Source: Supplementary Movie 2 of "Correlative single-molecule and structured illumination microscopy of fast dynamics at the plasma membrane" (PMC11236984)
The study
The authors build a TIRF microscope that combines a flat-top laser beam with illumination from several angles, set by a spatial light modulator, and can switch to structured illumination. They test it on purified proteins and on receptors in living cells.

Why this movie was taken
It is a cell-free test of single-molecule imaging. Purified reHaloTagF, a HaloTag variant that binds its ligand transiently, is fixed by its His-tag to a tris-NTA-coated glass coverslip. The ligand HTL-MaP555 is a fluorogenic dye, added at 50-200 pM in PBS, and imaged by TIRF at 25 °C. Three panels: left, coated surface without dye; middle, with dye; right, computer-simulated data with non-diffusing emitters that switch off at random. Grey is the fluorescence signal (simulated on the right); green marks tracked localizations belonging to immobile trajectories longer than 2 frames. The clock runs from 0.000 to 2.475 s over 100 frames, about 25 ms apart. Scale bar 2 µm.

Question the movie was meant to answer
What single-molecule signals appear on the surface with and without dye, where and for how long, and how do they compare with the simulation?

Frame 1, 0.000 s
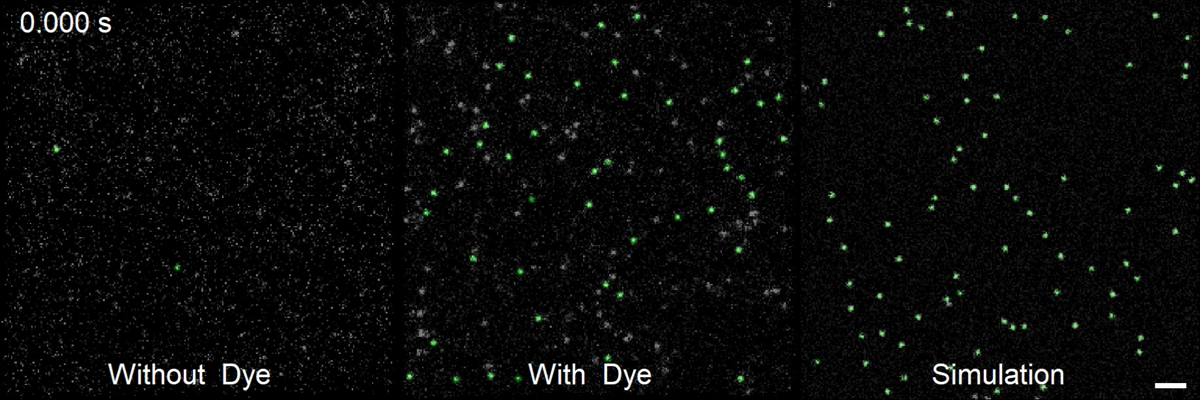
The system is a cell-free binding surface. Purified reHaloTagF is held on the glass through its His-tag, gripped by tris-NTA, while HTL-MaP555 diffuses in the buffer above. Ordinary HaloTag bonds covalently to its ligand, whereas this variant lets it go, so one protein can be labelled repeatedly by fresh dye. MaP dyes are known to favour a dark, closed form in water and a fluorescent, open form once seated on HaloTag. With TIRF exciting only a thin layer at the glass, a bound dye should appear as a fixed spot until it leaves, bleaches or blinks. The experiment asks where such spots arise and how long they last.

At the start, reHaloTagF with dye already carries about 45 tracked, well-separated emitters, against two on the dye-free surface, so most of the signal depends on dye. Those two probably come from fluorescent impurities or chance noise. Many fainter spots with dye are untracked; they may be brief or mobile dye, nonspecific sticking, or emitters too dim to follow. The simulated emitters are nearly all tracked, as expected for ideal fixed molecules. Tracking implies persistence beyond two frames, but one frame cannot give dwell times or prove that each spot sits on reHaloTagF.

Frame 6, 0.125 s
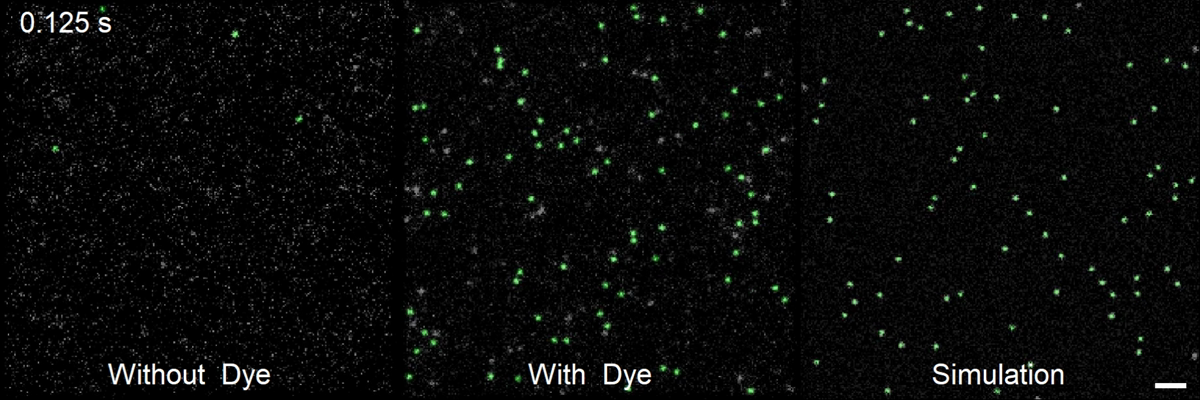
Over 125 ms, the reHaloTagF surface exchanges its bright molecules: some dyes stay put while others vanish and new ones light up at fresh positions. Several emitters hold the same position throughout, as expected for dye seated on glass-anchored protein. Others go dark within two or three frames, while new spots reach full brightness almost at once, fitting binding that switches the fluorogenic dye on. Each loss could be unbinding, bleaching or blinking, and nothing here separates them.

Tracked emitters with dye rise from about 45 to roughly 75, but binding has not surged, because the number of lit spots, tracked or not, does not rise. Molecules about to disappear when recording began could not meet the track-length rule, and every dye tracked at the start lasts at least three frames, so the first count was probably low. Without dye, only about four are tracked, including one persistent spot and newcomers, so a small background also turns over. The simulated emitters stay fixed and also come and go, with somewhat fewer now than at the start, so turnover without motion is shared with the real dye.

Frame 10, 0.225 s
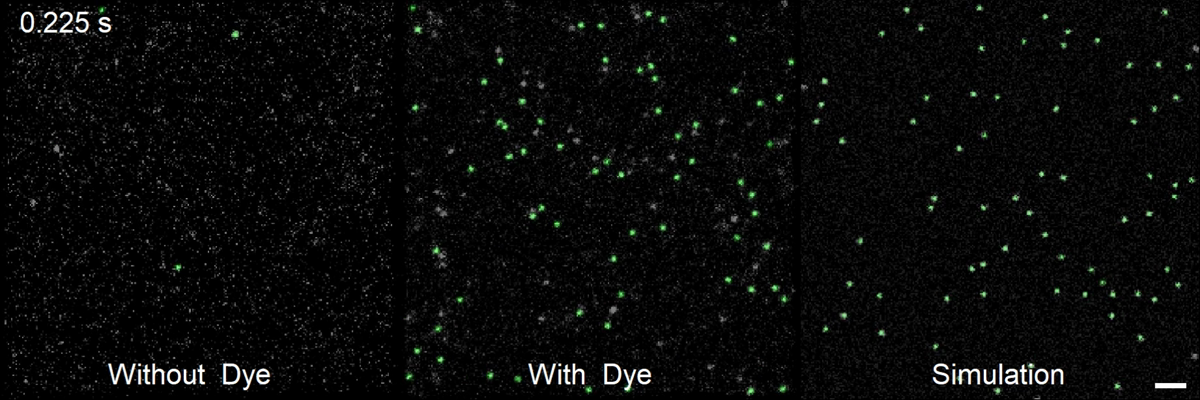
The reHaloTagF surface now looks close to a steady balance between dye molecules appearing and going dark. About 60 emitters are tracked with dye, against roughly 70 before, although many individual spots have been replaced. This levelling supports the view that the early rise came from the tracking rule rather than surging binding.

Visible lifetimes differ widely. Some emitters hold position and brightness for the full 100 ms, while a closely spaced pair is lost together within one frame, probably by chance. Two new emitters light up less than a micrometre from an existing one and outlast it, probably dyes on separate nearby proteins. Several untracked spots last only a frame or so, as brief binding or nonspecific contact might, but noise and missed detections also contribute.

Without dye, only about three are tracked, one bright spot persisting throughout. Simulated emitters keep switching on and off in place at roughly similar density, so the real turnover needs no lateral motion, but its cause remains open.

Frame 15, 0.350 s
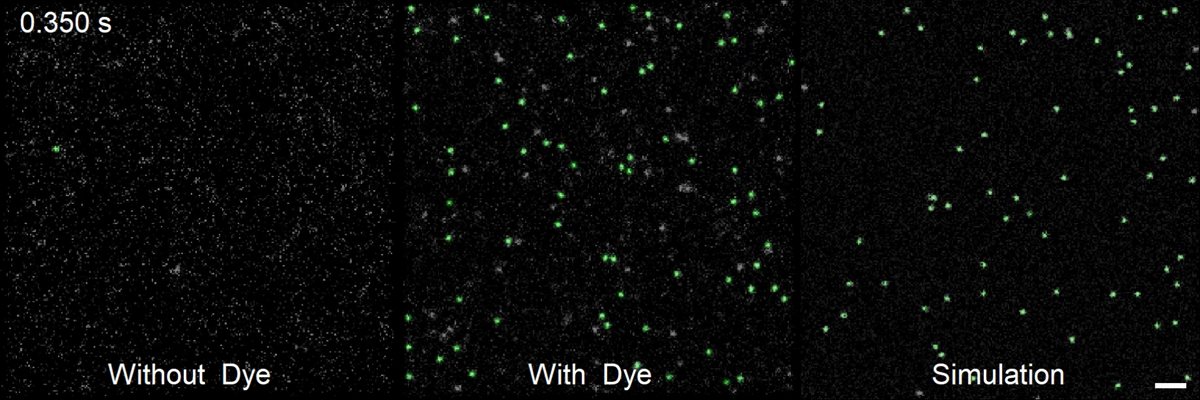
The dye population stays near steady state while individual molecules keep exchanging: about 70 emitters are tracked with dye, slightly more than at the last count, although many are different ones. Several newcomers light up early and hold the same position for 75 to 100 ms, while older neighbours disappear. Two emitters within half a micrometre of each other part ways when one goes dark and the other stays lit, and elsewhere a new one lights up about as close to an established one. Such independent switching fits single dyes on separate reHaloTagF proteins.

The dye-free background changes too. Its long-lasting bright emitter disappears, another dims out of tracking but shows again faintly at about the same place, and a third, tracked at the very start and then faint, becomes the only one tracked. Impurities blinking on the glass probably explain this, so dark gaps need not mean release.

The simulated emitters also turn over in place at similar density. That match supports immobility and random switching off, but cannot say whether real losses are unbinding, bleaching or blinking.

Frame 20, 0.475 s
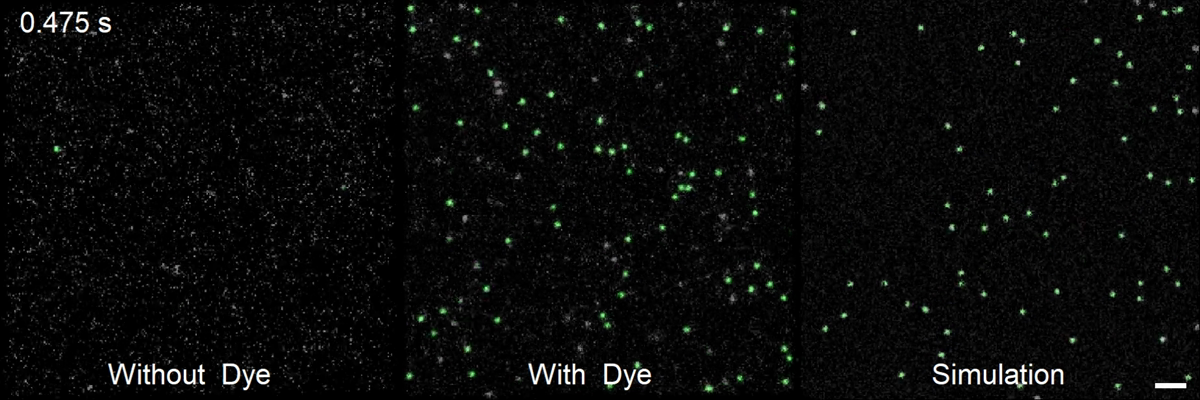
The reHaloTagF surface stays near steady state, with about 70 to 75 emitters tracked, and shows that close neighbours can switch independently. Two broad, untracked smears at the start each become a tracked emitter beside a dimmer one about half a micrometre away; within about 50 to 100 ms both members of each pair are tracked, in fixed positions. Each pair is most simply two dyes on neighbouring proteins, so to the earlier explanations for untracked signal I would add dyes too close together to separate reliably. One pair gains two more emitters within about a micrometre, all still lit at the end; chance or locally dense protein could explain that group. Elsewhere, the middle of three close dyes goes dark while the outer two persist.

Without dye, one site drops from tracking for a single frame and returns in place; another lasts about 100 ms. Impurity blinking or missed detection could explain the gap. Simulated emitters keep turning over without moving.

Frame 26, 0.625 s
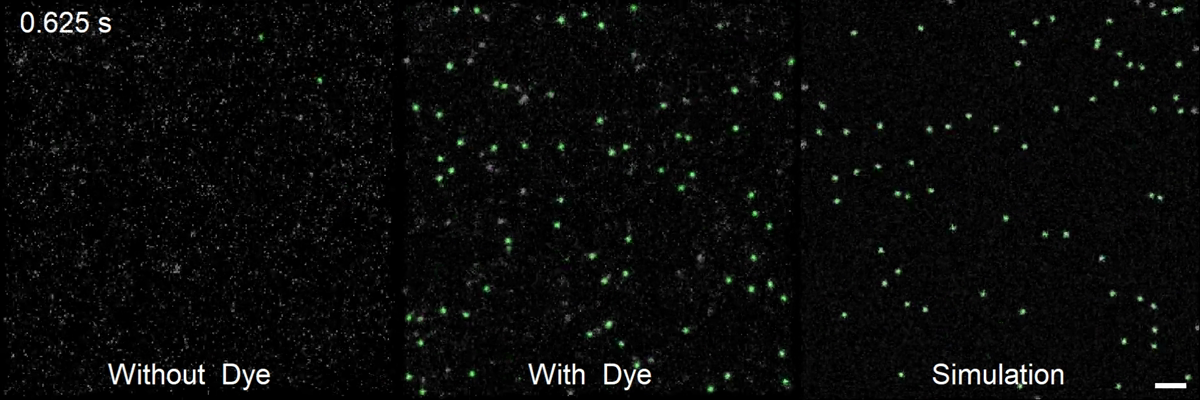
The reHaloTagF surface stays near steady state, with about 65 emitters tracked, and this interval shows that losing a track is not the same as losing a dye. One tracked emitter broadens and brightens within about 75 ms, then falls out of tracking yet stays lit to the end. Probably a second dye has lit up too close to separate, although poor fitting is possible. Nearby, untracked signal resolves into two tracked emitters about half a micrometre apart, which outlast an established neighbour. A track can therefore start late or stop early, so its length may understate how long a dye was lit.

Several dyes hold position for the full 150 ms; in a close trio, one goes dark early while the other two remain. Without dye, the one tracked site fades while two others last at least 75 ms. One of these is the long-lasting early emitter, lit again at the same place after about 0.25 s dark, so fixed impurities can persist and relight much as dye does. Duration alone cannot identify specific binding; the much higher density with dye remains the stronger evidence. Simulated emitters still switch in place.

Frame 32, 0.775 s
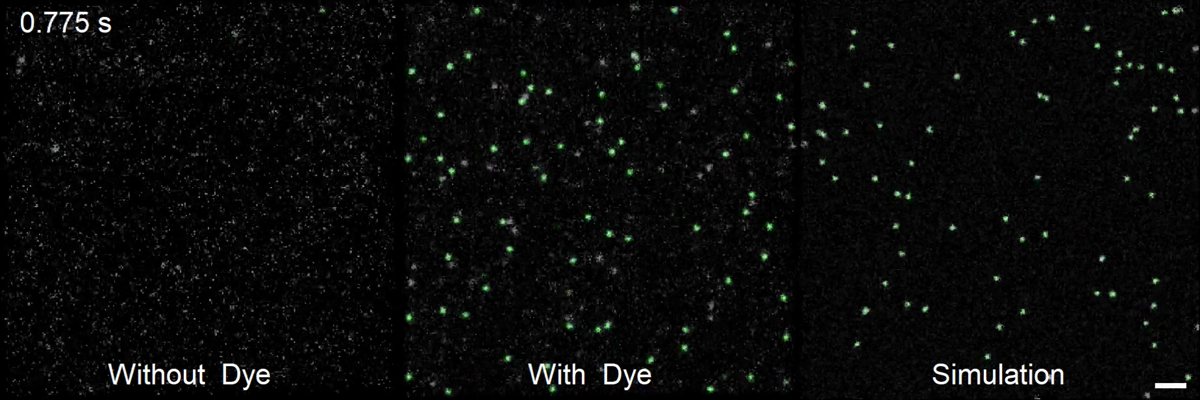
The reHaloTagF surface remains near steady state, with about 65 to 70 emitters tracked, but one stretch of fluorescence can be split into several tracks. Of three neighbours within about two micrometres, one falls out of tracking for roughly 75 ms while still visibly lit, then is tracked again in place. A broad untracked signal beside it also becomes tracked by 0.700 s without moving. Crowding or poor fitting probably explains both, so neither shows release and rebinding.

Another emitter appears at 0.650 s, is nearly dark at 0.725 s, and returns at the same position one frame later. Blinking or a missed detection is simplest, because a new dye binding that protein within 25 ms seems unlikely at picomolar dye. Several other dyes stay lit in place for the full 150 ms, and one of a close pair goes dark while its partner persists.

Without dye, both earlier sites are lost, leaving at most one dim tracked emitter. Simulated emitters still switch without moving.

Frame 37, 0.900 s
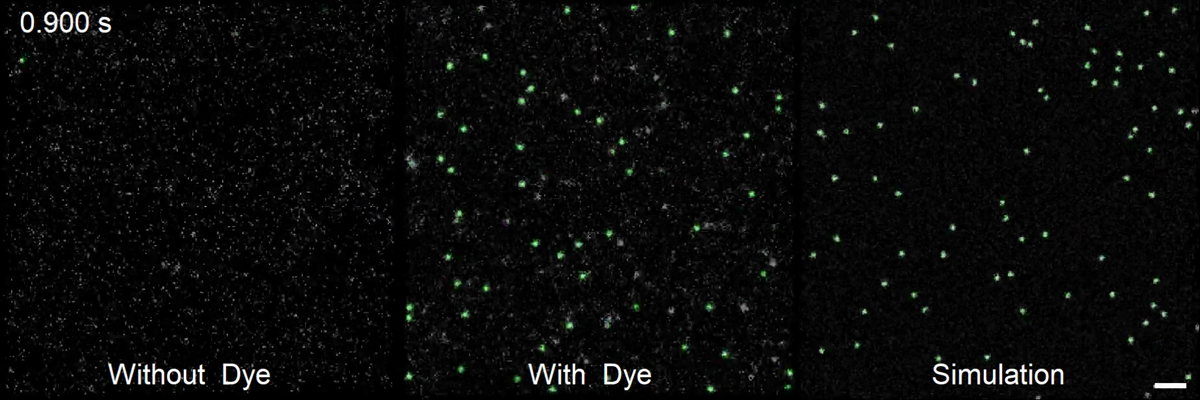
The reHaloTagF surface loses more dyes than it gains, with roughly 55 tracked against 65 to 70. Chance turnover could still give this drop, and part of it comes from tracking. At two sites, a tracked emitter gives way to a broader signal that stays bright but untracked, again probably dyes lighting up too close together, though poor fitting is possible.

Individual dyes keep exchanging. A second dye lights up less than a micrometre from an established one; both are tracked at 0.825 s, then the older one dims out of tracking while the newcomer persists. Elsewhere one dye fades at about 0.850 s as others appear about a micrometre away at separate, fixed positions, more simply fresh binding to nearby proteins than one dye hopping. Several dyes hold position for the full 125 ms.

Without dye, a site that glowed faintly earlier becomes tracked by 0.875 s, so dim background can cross the detection threshold without any binding. Simulated emitters still turn over in place.

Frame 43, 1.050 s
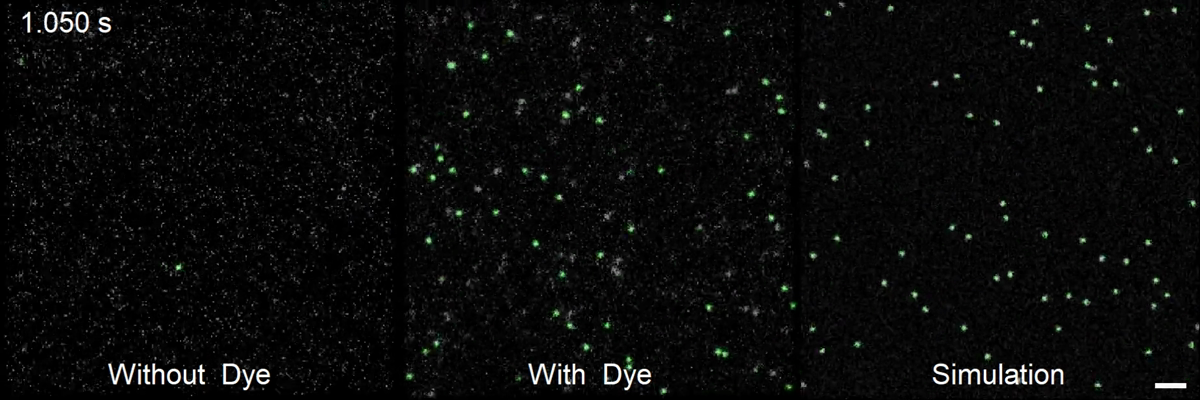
The reHaloTagF surface reaches its lowest tally so far, just over 40 tracked at 1.025 s and about 50 at 1.050 s, roughly a third below the 75 or so of 0.450 s. Losses outran arrivals, by chance, bleaching or missed tracking; the fall alone cannot say which. Two neighbours stay lit for the full 150 ms while dyes light up on either side of them at about 0.975 and 1.000 s, so four share a patch about 2 µm across, probably on separate proteins. In a nearby trio, the members go dark or drop out of tracking one at a time, so the losses are independent. Elsewhere a newcomer appears within a micrometre of an established dye and outlasts it.

One faint signal stays in place for roughly 75 ms or more before being tracked, and another remains broad and untracked for at least 100 ms. Untracked light is therefore not always brief or mobile; dim or crowded dyes are likely.

Without dye, a site tracked during the first 250 ms is tracked again at the same place by 1.000 s and persists, so a fixed impurity can relight and resemble binding. Simulated emitters again switch in place.

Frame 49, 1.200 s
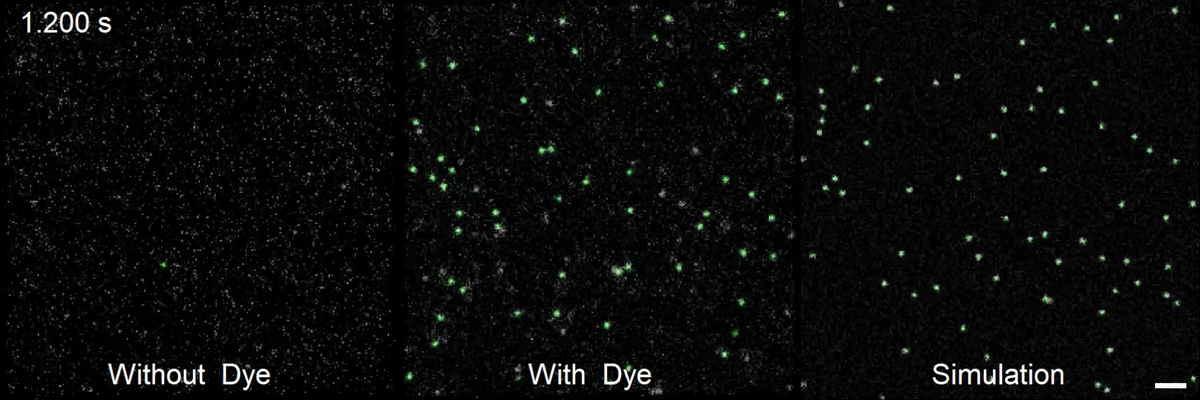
The reHaloTagF surface keeps its balance, with roughly 55 emitters tracked against about 50, while dyes keep lighting up close to others already bound. Two dyes about 2 µm apart stay lit for the full 150 ms, and by 1.200 s each has gained a neighbour about a micrometre away. Elsewhere a dye tracked from 1.100 s stays put while diffuse light beside it becomes a second tracked emitter, about 0.6 µm away. The broad signal noted earlier also brightens, then resolves into two, which supports crowding as one source of untracked light. Another emitter is faint, is tracked for about 100 ms, then stays faintly lit in place, so its track again understates how long it emitted.

Such groups need not mean clustered protein: four simulated emitters briefly line up within about 3 µm. Without dye, one site vanishes and another is tracked from 1.100 s less than a micrometre away, lasting about 100 ms. Proximity, like duration, therefore cannot identify specific binding.

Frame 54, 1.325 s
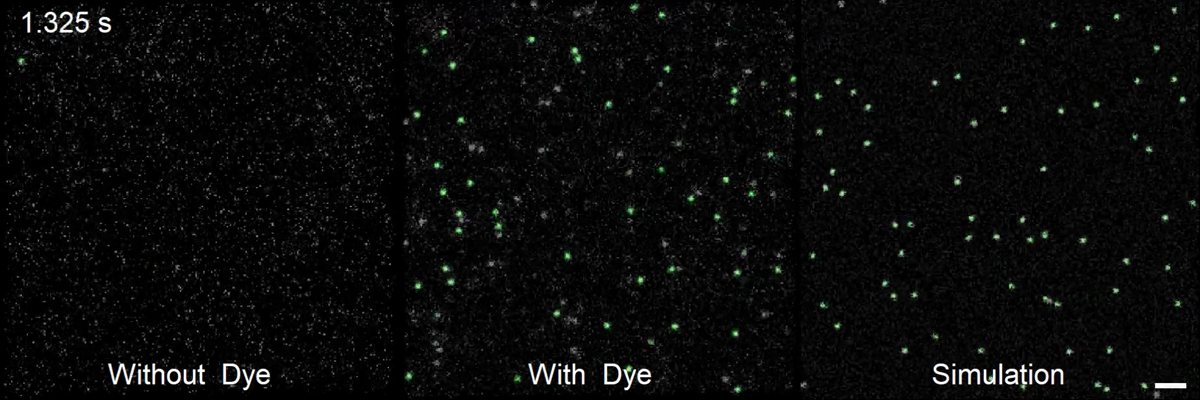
The reHaloTagF surface keeps exchanging dyes, with about 45 to 50 emitters tracked against roughly 55, a dip that could be chance. Survival differs sharply between neighbours. Five emitters within about 2.5 µm stay tracked until 1.275 s, then three drop out together and a fourth by 1.325 s, yet four others about 2 µm away remain lit throughout. A shared loss of focus or illumination would probably have dimmed both groups, so independent losses clustering by chance are simpler. One of the three is still faintly lit when its track ends.

The two emitters that had just resolved from a broad signal also part: one dims out of tracking and is dark by 1.250 s, while its partner is still tracked. A new dye lights up at 1.250 s and stays put, beside a dim signal that lingers untracked for about 100 ms.

Without dye, three separate sites are tracked in turn, never more than two at once. Simulated emitters still switch in place.

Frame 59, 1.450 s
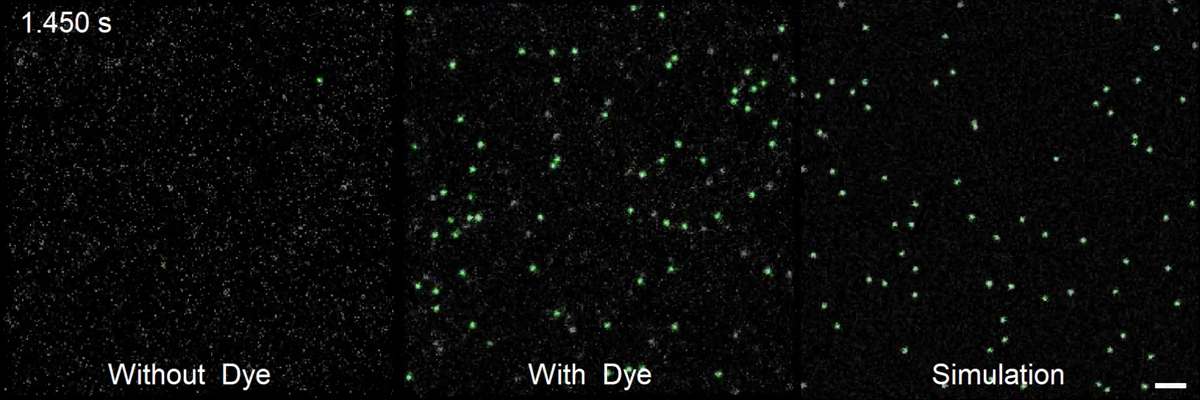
The reHaloTagF surface stays near steady state: roughly 60 emitters are tracked with dye, reversing the earlier dip to 45 to 50 and supporting chance fluctuation. Some of the gain is probably dyes that were already lit becoming trackable. In one patch about 2.5 µm across, two established dyes stay put while four neighbours join them between 1.350 and 1.425 s. Two of these appear where untracked light already glowed.

Broad light present from 1.400 s likewise becomes two tracked emitters about half a micrometre apart by 1.450 s, and an established dye gives way at 1.400 s to a pair beside it. Crowded dyes on neighbouring proteins explain both most simply. Elsewhere one emitter is tracked for only about 75 ms and then goes dark, while others last the full 125 ms.

Without dye, one site vanishes and a distant one is tracked from 1.375 s onward. Simulated emitters still switch in place.

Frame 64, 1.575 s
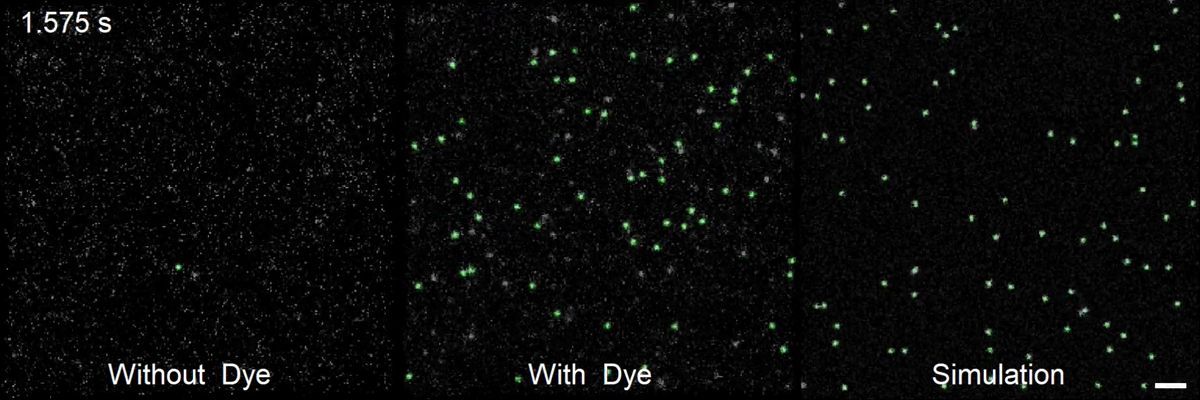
The reHaloTagF surface stays near steady state, with about 55 to 60 emitters tracked, but local groups form and dissolve quickly. The patch that had just gained neighbours loses three members by 1.500 s, while two dyes within it stay lit throughout. About 9 µm away, another established pair gains neighbours at 1.500 and 1.525 s, making four emitters within about 2.5 µm, even as a nearby dye goes dark. This reshuffling, without net gain, fits independent arrivals and losses on scattered proteins rather than stable clusters.

Tracking still misses light. One dim signal stays in place untracked for the full 125 ms, and another emitter drops out of tracking at about 1.525 s while visibly lit, then is tracked again. A pair about 0.4 µm apart loses one member by 1.550 s.

Without dye, the tracked site is lost by 1.475 s and none appears until 1.550 s, which strengthens the case that dye accounts for most signal. Simulated emitters still switch in place.

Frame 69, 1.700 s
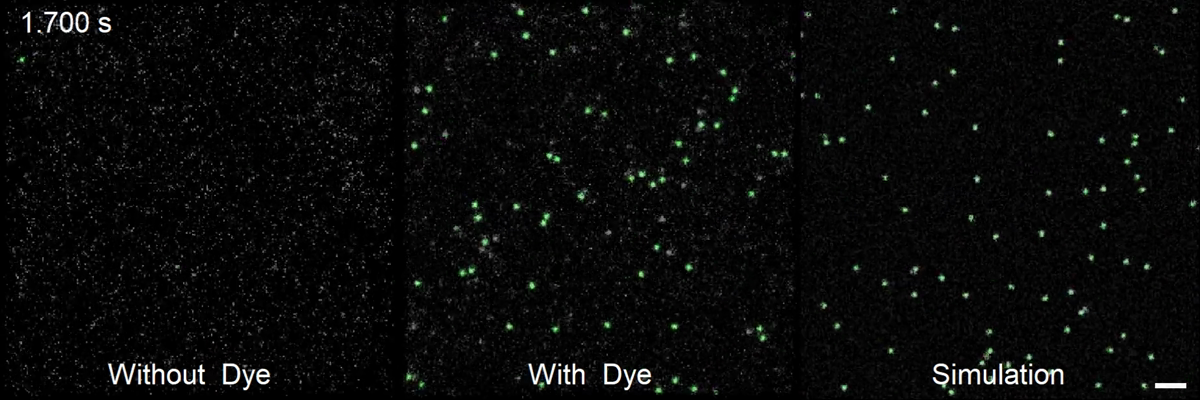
The reHaloTagF surface holds near steady state, with about 55 emitters tracked, while one neighbourhood empties and others fill. The gathering of dyes that had recently gained members falls from seven tracked emitters, spread over about 5 µm, to one. The losses are staggered, one or two per frame at most steps, as expected if each dye goes dark independently, and more distant dyes stay lit. This supports the earlier reading that such groups are transient coincidences.

Meanwhile, a faint, broad signal present since 1.575 s resolves into one tracked emitter at 1.650 s and two, about half a micrometre apart, by 1.675 s. A second dye lights up about as close to one held throughout, and a newcomer joins three established dyes. Another emitter lasts only about 75 ms, so brief and long-lived dyes coexist.

Without dye, the one tracked site is lost after 1.600 s, none is tracked for two frames, then a distant site appears. Simulated emitters still switch in place.

